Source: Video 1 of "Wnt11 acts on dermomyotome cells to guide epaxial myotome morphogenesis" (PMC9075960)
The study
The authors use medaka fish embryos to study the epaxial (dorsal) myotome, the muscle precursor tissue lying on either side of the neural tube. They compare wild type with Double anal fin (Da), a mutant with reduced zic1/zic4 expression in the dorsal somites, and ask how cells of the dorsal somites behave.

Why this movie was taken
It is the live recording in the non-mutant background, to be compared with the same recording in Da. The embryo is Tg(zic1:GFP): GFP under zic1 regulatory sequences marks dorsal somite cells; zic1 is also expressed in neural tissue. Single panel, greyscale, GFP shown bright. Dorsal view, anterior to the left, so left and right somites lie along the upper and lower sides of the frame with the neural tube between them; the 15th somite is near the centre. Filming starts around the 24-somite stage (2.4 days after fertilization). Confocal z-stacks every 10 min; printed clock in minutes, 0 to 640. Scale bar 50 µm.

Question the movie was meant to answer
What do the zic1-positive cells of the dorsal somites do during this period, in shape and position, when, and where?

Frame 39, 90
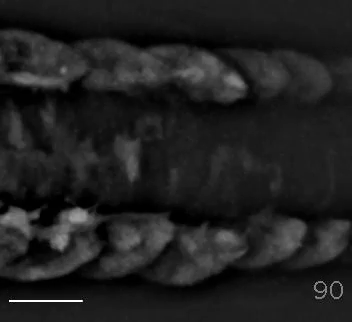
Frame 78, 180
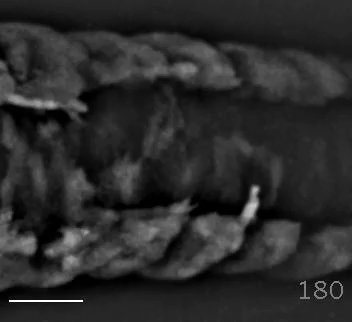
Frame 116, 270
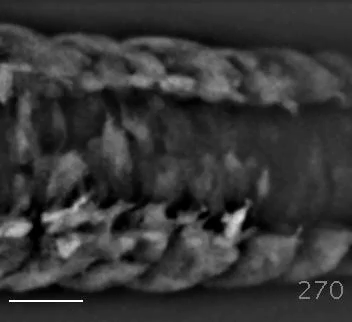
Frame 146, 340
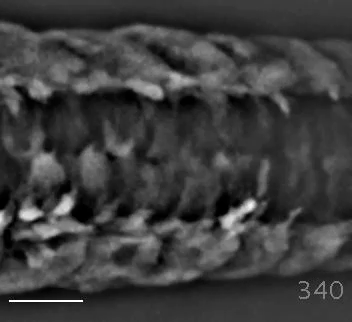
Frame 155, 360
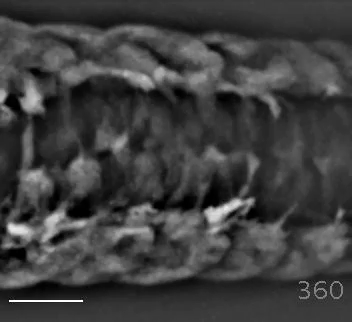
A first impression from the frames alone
One dominant explorer per somite, arising at the posterior medial corner and leaning tailward. The frames show that the first long protrusion of several successive somites starts at the posterior end of the medial edge: the mid-trunk somite from 70-80 min, the next by 270, the next from 360-420, and lagging-row corners at 120 and 270-340. Slender cells in both rows mostly slant so that the medial tip is the more posterior end, giving a mirror-symmetric chevron. The notes mention individual corners but do not treat this as a rule. Inference: the somite's own anterior-posterior polarity, or a cue at the somite boundary, may pick a leader cell, rather than every edge cell being equally able to protrude. The oblique overlap of neighbouring somites could also expose the posterior corner best to a dorsal view.

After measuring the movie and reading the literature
First muscle-edge protrusions favour the somite's rear corner
In one fish embryo, the first protrusion seen on each of seven back-muscle segments came from its tailward inner part, but side views of other embryos show protrusions along the whole edge, so the bias may simply reflect the slanted shape of the segment rather than one chosen leader cell.

The test this idea most needs, lateral or 3D time-lapse of the first protrusion, cannot be run: the movies are dorsal views without depth. The lateral stills in the paper count against a lasting posterior leader.

The dorsal edge of the fish somite sends out protrusions as it starts to climb over the neural tube. The first reader proposed one leader per somite, born at the posterior medial corner, leaning tailward, perhaps chosen by somite polarity.

Part of this is seen. Reading zoomed frames by eye, unblinded, I could follow onset in seven somites of this embryo. In seven of seven the first visible projection lay in the posterior third of the medial edge, in six at the corner. The slant is also seen: 23 of 24 edge bands lean tailward in mirror image while the middle of the neural tube does not. But these bands include the somite outlines, and neural tube beside the edge leans the same way, more weakly. Automated detection gave only a mild bias.

The 'one leader' part does not hold. One bright lower cell persists for hours, but its somite has a mid-edge spike at 150 min, the somite in front has two at 110 min, the upper mid somite has a mid-edge lobe at 130 min, and an upper somite has several parallel processes from about 360 min.

Geometry is my preferred account, but it is inferred. The posterior boundary of the lower mid somite leans 39-57 degrees tailward. The explorer leans 47 degrees at 140 min, the first usable value, but falls to 12 by 210 min before leaning back; its tilt at onset could not be measured. The corner is the free tip of a slanted block lying over the next somite, where a dorsal view shows protrusions best. Bandpass filtering and changes in attitude between frames add to the visibility problem.

Other movies repeat it in part. Three early processes in the wnt11 morphant are at posterior corners. In Da two late ones are, but an earlier bump is mid-edge.

The paper speaks only of the 'tip of the dorsal somites' and counts protrusions by size. Fig 3C and 7F show anterior, middle and posterior origins and some bare posterior shoulders; several Da somites in Fig 3F peak anteriorly. About two large protrusions per somite are counted. These somites are more anterior and probably older, so a posterior FIRST protrusion stays open. Fig 3J appears to show this same explorer, without comment on position.

I found no posterior-first order in print. What remains is a modest onset bias in one embryo, probably shape-driven.

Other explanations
1. Somite anterior-posterior polarity or a boundary cue picks a leader cell (about 20%). For: 7 of 7 first onsets posterior, in both rows; three corner processes in the wnt11 morphant. Against: anterior and middle origins in lateral views; several of 5 Da somites in Fig 3F peak at the anterior dorsal corner; mid-edge bump in Da movie. Untested: no half-somite marker or polarity disturbance.
2. Visibility bias or image processing as the main cause (about 20%). For: the somite in front hides the anterior edge in dorsal view; embryo attitude or focus changes between time points, e.g. 90, 110, 150 min; an FFT bandpass filter and Image Stabilizer were used, and filtering plausibly makes the black halos. Against: the lower mid explorer is followed for hours and appears in the paper's Fig 3J.
3. Tissue-wide shear or axis elongation. For: neural tube beside the edge also leans tailward. Against: weaker there, and mid neural tube is near 0. Could explain some of the slant, not the origin.

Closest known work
Nearest: PMC9075960 (source, opened): same cells, same protrusions, and a picture of the corner example. Left as new: only the count that first visible protrusions were posterior in 7 of 7 somites of this one embryo.
PMC3966816 (opened, keyword passages): Wnt11 needed for oriented migration from the dorsomedial lip in chick; related pathway; keyword search for head-tail position gave nothing relevant.
PMC5667637 (opened, keyword passages): zebrafish Pax7 dermomyotome cells concentrate at dorsal edge and vertical borders, with examples entering muscle from the posterior border; later stages, not dorsal protrusions.
PMC11664171 (opened, keyword passages): sclerotome cells move dorsally into somite boundaries; different tissue.
PMC10336567 (opened, keyword passages): protocol from the same project; no positional rule found.
PMC2693541 (search listing only): sclerotome halves differ molecularly; background.

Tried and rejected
Automated protrusion detection: many false hits at notches between somites, lost bright or dim somites; used only for a rough tilt count, which showed a mild bias. Structure-tensor slant in edge bands: includes the somite outline, cannot separate cell tilt from somite shape. Explorer segmentation: wrong object at 70-90 min and merged with the body in several later frames, so tilt at onset is unmeasured. 'One explorer per somite' rejected on counter-examples in the movie and on Fig 3C and 3I. Independence from zic1/wnt11 dropped: one embryo each, with a Da counter-example.

